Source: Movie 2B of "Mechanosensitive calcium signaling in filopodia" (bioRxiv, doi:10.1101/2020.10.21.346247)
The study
The authors use optical tweezers to pull on single filopodia (thin membrane projections) of cultured human cells while imaging calcium, and test which channels, if any, are involved in any response.

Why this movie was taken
It is part of the first pulling experiments, in a wild-type HEK-293 cell without drugs. The cell expresses mApple-myosin X, which promotes filopodia formation, and the calcium sensor GCaMP6f (green, brighter when calcium rises). A fibronectin-coated bead held in the optical trap is attached to the tip region of one filopodium; the stage moves the cell away from the trap (about 5 nm/s in these experiments), stretching it. This is a short slow-motion excerpt of a longer recording (Movie 2A). There is one panel, showing only the green channel; bead, trap and myosin X are not displayed, and the frames do not mark which filopodium is pulled. Recorded at 2 frames per second; printed clock 96.5 to 109.0 s (its zero point is not stated). No scale bar.

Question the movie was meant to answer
Does the calcium signal in a filopodium change while it is being pulled, and if so, where and how over time?

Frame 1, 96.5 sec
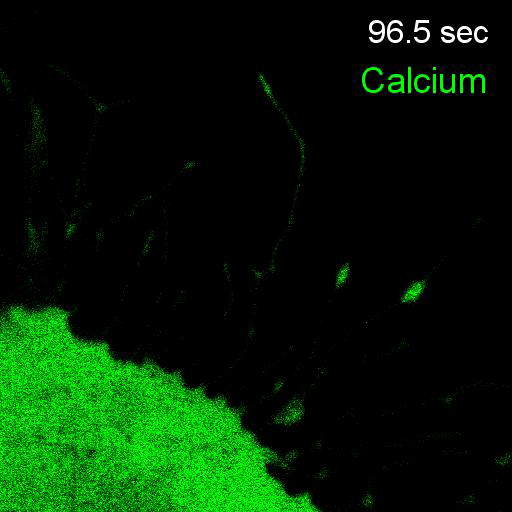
This HEK-293 cell extends many filopodia, thin membrane tubes that in general are built around a bundle of actin filaments. Myosin X walks along such bundles toward the tip, where in other cells it binds integrins and helps talin activate them (PMC8456781). Integrins bind fibronectin, so the bead probably grips the membrane and, through integrins, the actin inside. Resting cells keep cytosolic calcium near 100 nM against millimolar levels outside, so even brief channel opening could quickly raise calcium in so small a volume. The pull asks whether tension does this, and whether a rise begins at the tip, the shaft or the cell body.

At this moment the cell body gives a strong GCaMP6f signal while most filopodia are barely detectable. That contrast mostly reflects how much cytoplasm, and therefore sensor, each holds; it does not show that calcium is lower in the filopodia. Two compact bright swellings on neighbouring filopodia are probably local pockets of cytoplasm; the longer recording of this cell (Movie 2A) shows that they are also rich in myosin X. One long, bent filopodium is visible along much of its length and is brightest toward its tip. It is the pulled one: in Movie 2A the trapped bead sits on its tip. Its brighter tip could mean calcium already somewhat raised, but thickness or focus could also explain it. A single frame cannot separate these; brightening without matching thickening or movement would favour calcium.

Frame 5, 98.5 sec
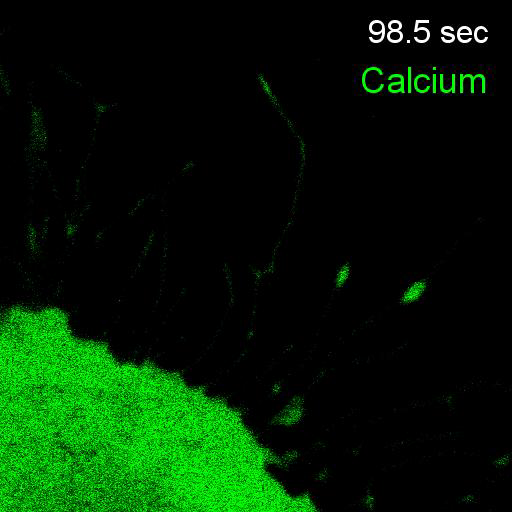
Calcium shows no resolvable change over these two seconds, in the filopodia or the cell body. The pulled filopodium keeps its shape and its brighter tip region, both swellings hold steady, and the faint filopodia vary only at the level of photon noise. At about 5 nm/s the pull adds only some 10 nm, too little to see, so unchanged geometry does not mean absent force.

GCaMP6f generally dims within about a second once calcium falls, so the steady swellings are not brief calcium pulses. They fit standing pockets of cytoplasm better, although sustained high calcium would look the same.

The persistent bend says something about the mechanics. A thin tube pulled only at its two ends should straighten, yet the bead holds this filopodium by its tip (Movie 2A) and the bend remains. Either tension is still too low to straighten it, or the shaft is anchored to the substrate at the bend or the kink nearer the cell, which would concentrate tension in the outer segment. This interval serves as a baseline for any later rise.

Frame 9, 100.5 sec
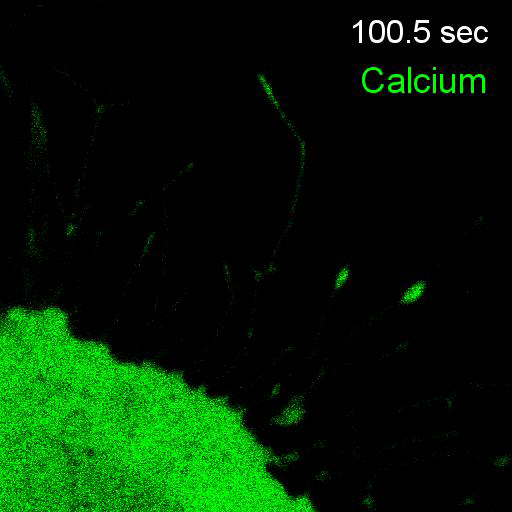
Calcium remains at baseline until 100.0 s, and then begins to rise in the outer part of the pulled filopodium. In the latest frame GCaMP6f is about 40% brighter at the tip and about half as bright again between tip and bend, well beyond the variation of the preceding frames, with no visible thickening or movement. The shaft just past the bend gains less, and the kink and the inner stretch near the cell do not change. The cell body, both swellings and most other filopodia show no comparable change, so a rise spreading out from the cell body is not supported.

A step seen in a single frame is still only the start of an event. Calcium is probably entering through channels in the outer filopodium, where the small volume lets even a modest influx register. A slight focus shift or sensor-containing cytoplasm moving outward could look similar. Persistence, and spread past the bend toward the cell body, would favour local entry. The bend itself has not straightened, so tension still cannot be read from shape.

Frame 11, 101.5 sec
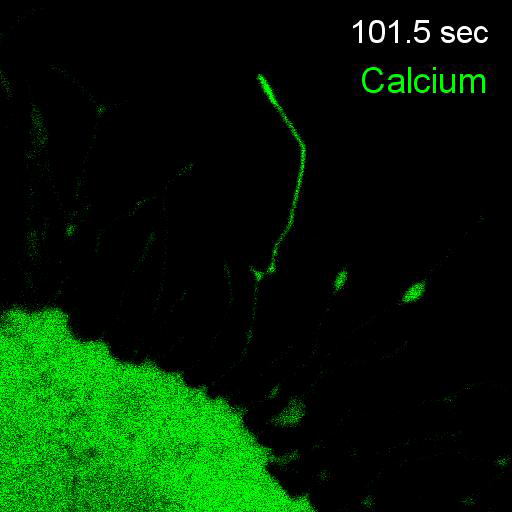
Calcium has now clearly risen inside the pulled filopodium, confirming the onset at its tip. Within half a second GCaMP6f brightens strongly from the tip past the bend, while the part nearer the cell is still dim. By 101.5 s the signal has reached the branched kink and, more weakly, the thin stretch leading to the cell body, while the tip and the segment outside the bend already hold a steady, high level. The rise therefore travels from tip to base.

The outline hardly changes, the shaft keeps nearly the same width and neighbouring filopodia do not brighten, which argues against thickening or a focus shift; sensor flowing out of the cell body would fill the base first. Most likely, channels near the tip opened and let in external calcium, which then spread as free and sensor-bound calcium by diffusion, possibly helped by further channels along the shaft. The cell body shows no matching rise; its signal stays within about 2%, although a small local change could be lost in so large a volume.

The response is confined to the filopodium that carries the bead (Movie 2A), which is what a pull-induced signal would look like, but that alone does not prove that tension opened the channels.

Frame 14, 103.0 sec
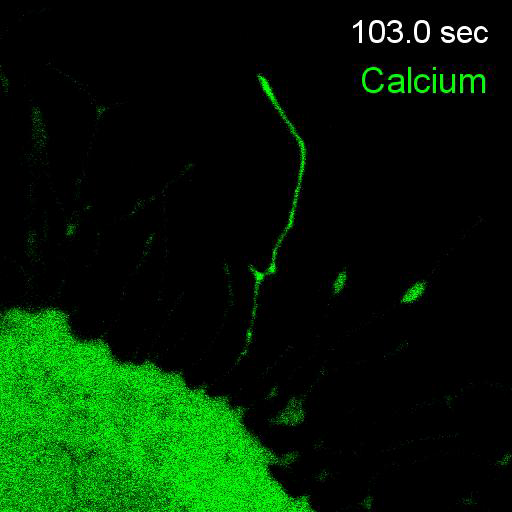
Calcium keeps moving down the same filopodium toward the cell, but more slowly than at the onset. GCaMP6f brightens at the branched kink and its short side branch, then progressively along the thin inner stretch, which by 103.0 s is visible to just short of the cell edge. The first rise covered most of the outer shaft within half a second, whereas this shorter inner part takes over a second to fill. Arrival times that lengthen steeply with distance are what diffusion from a distal source would give, with buffers and pumps removing calcium on the way; a self-renewing wave would keep a more constant speed. The kink could also slow the spread by holding extra cytoplasm.

The tip and outer shaft stay bright. Channels there are probably still admitting calcium, although slow clearance or sensor unbinding could contribute. The cell body and neighbouring filopodia show no matching rise; any calcium arriving at the base would be quickly diluted in the large cell body. The smaller myosin X-rich swelling beside the kink keeps its brightness but has slid along its own filopodium toward the cell, by roughly a third of its length since 98.5 s, probably carried by retrograde actin flow.

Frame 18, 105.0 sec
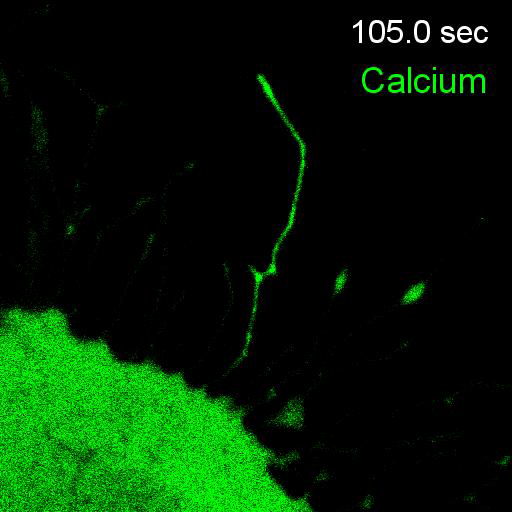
Calcium in the responding filopodium has settled into a plateau, with only slow further filling at its base. The tip, outer shaft and kink keep a strong GCaMP6f signal, while the inner stretch becomes slightly more continuous and its faint end reaches closer to the cell edge by 105.0 s.

The outer shaft has now stayed bright for about four seconds, longer than GCaMP6f usually takes to dim once calcium falls. This strengthens the case that calcium there is still raised, either because channels keep admitting it or because pumps clear it slowly. Display saturation could hide modest changes in the brightest parts.

The dim base fits a continuing distal supply draining into the cell body, which would act as a large sink, although a thinner or slightly out-of-focus base would also look dim. The cell body and neighbouring filopodia vary only within noise, so the detectable response remains confined to this filopodium.

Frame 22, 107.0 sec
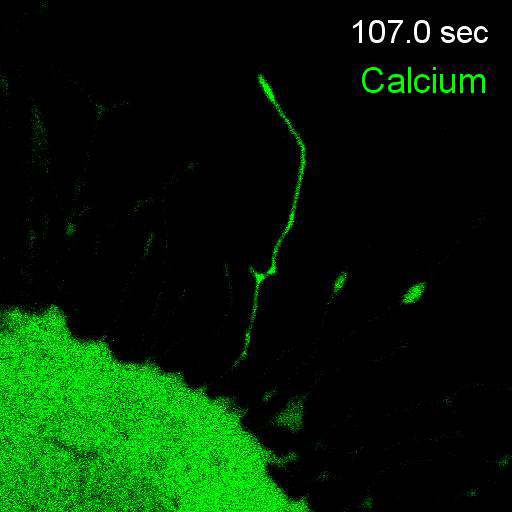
Calcium in the responding filopodium holds its plateau, and the slow filling at its base has stopped. GCaMP6f stays strong from the tip through the kink, while the inner stretch still fades just short of the cell edge. The segment between tip and bend looks slightly fainter in the last two frames, but this is too close to flicker to call a decline.

A profile that stays fixed for two seconds suggests near balance: calcium probably still enters distally, while pumps, buffers and loss into the cell body remove it. The dim base then looks less like unfinished spread and more like a standing gradient, or simply a thinner or out-of-focus tube. Slow clearance without continued entry remains possible, though the signal has now lasted about six seconds.

The cell body and neighbouring filopodia vary only within noise, so no wider response is detectable.

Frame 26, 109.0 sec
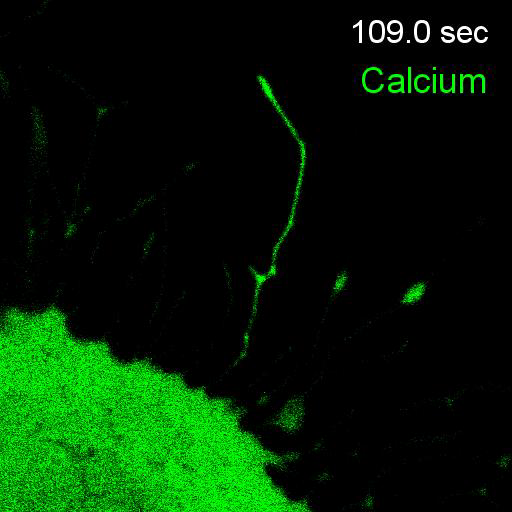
Calcium in the pulled filopodium is still high at 109.0 s, and no secure decline has begun. GCaMP6f at the tip and along the outer shaft stays within the range it has held since about 102 s. The outer limb of the kink dims over the last second or so, and the inner stretch is fainter by roughly a fifth in the final frame, but that stretch has flickered nearly as much during the plateau. The node where the inner stretch leaves the kink is, if anything, brighter than at 105 s, so calcium or cytoplasm may simply be shifting within the kink. The two myosin X-rich swellings keep their brightness, so general bleaching or a focus shift is unlikely to be masking a change.

A plateau of about eight seconds outlasts the sensor's own decay several-fold, so calcium itself must be staying raised. Probably, distal entry continues and roughly balances pumps, buffers and loss into the cell body; very slow clearance after entry has stopped is the main alternative. If entry were failing, the inner stretch, farthest from the source and next to the sink, should fade first, so its last-frame dip is worth watching.

The excerpt thus shows a calcium rise that begins distally, spreads toward the base and lasts at least eight seconds, with no detectable cell-body response. It cannot show which channels opened, or that tension opened them.

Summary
Filopodia hold so little cytoplasm that modest calcium entry can raise their calcium quickly, while the cell body dilutes what drains into it. From 96.5 to 100.0 s, GCaMP6f in the long bent filopodium, whose tip carries the bead in Movie 2A, stayed at its starting level, somewhat brighter toward the tip. At 100.5 s its tip and outer segment brightened by about half, and within the next half second the signal rose strongly from the tip past the bend. It reached the branched kink by 101.5 s and filled the inner stretch to just short of the cell edge by 103 s, with slower filling until about 105 s. It then formed a plateau that was still present at 109 s, with at most a slight late dip in the inner stretch and part of the kink. Channels in the distal part probably admitted external calcium, which diffused toward the base while buffers, pumps and the cell body removed it. Neither the cell body nor the other filopodia showed a matching rise.

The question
Yes for the calcium change; only partly for its cause. Calcium clearly rises in the pulled filopodium: compare 96.5 and 100.5 s with 103.0 s. The rise starts distally at about 100.5 s, spreads toward the base within about two seconds and persists to the end (105.0, 109.0 s). The nearly fixed outline and quiet neighbours argue against thickening or focus change. The longer Movie 2A shows what follows: a shallow dip at 110 to 115 s, a higher signal by 120 to 127 s, and a return to near the starting level only by about 170 s.

Force is not shown, so this movie alone cannot tie the onset to a tension threshold. Calcium can also rise without a trap pull: in Movie 1, with the trap off, a filopodium other than the bead-carrying one flashes at 257 s, though loose beads lie near its base. Entry from outside is supported by Movie 7, where a filopodium pulled in calcium-free medium with EGTA shows no shaft signal. Which channel opened here is not shown; L-type channels are functional in filopodia of cancer cells (PMC5138832). The cell body is not saturated and stays within about 2%, but a small local rise at the base could be diluted below detection.

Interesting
1. Calcium crossed the outer shaft much faster than the shorter inner stretch. Plain diffusion predicts this, because arrival time grows with the square of distance, so no barrier is required; channels along the outer shaft or extra volume at the kink could add to it. The slowing is fairly certain; its cause is not, at two frames per second. Faster line scans, combined with photobleaching recovery of an inert fluorescent protein across the kink, could separate these.

2. The pulled filopodium kept its bend and kink throughout, although the bead holds its tip. Adhesions may anchor it there and concentrate tension distally, where calcium first rose. This is speculative. Imaging adhesion proteins and a membrane-tension probe while recording trap force, then cutting the anchor with a laser, would test it.

3. The smaller neighbouring swelling slides toward the cell by about a third of its length between 98.5 and 103 s, then stops, without losing brightness. It is rich in myosin X in Movie 2A, and in other cells myosin X patches in filopodia move inward at the speed of retrograde actin flow (PMC6689027). Flow probably carries it, and its steady signal makes it a fair control for bleaching and focus. Co-imaging actin would test this.

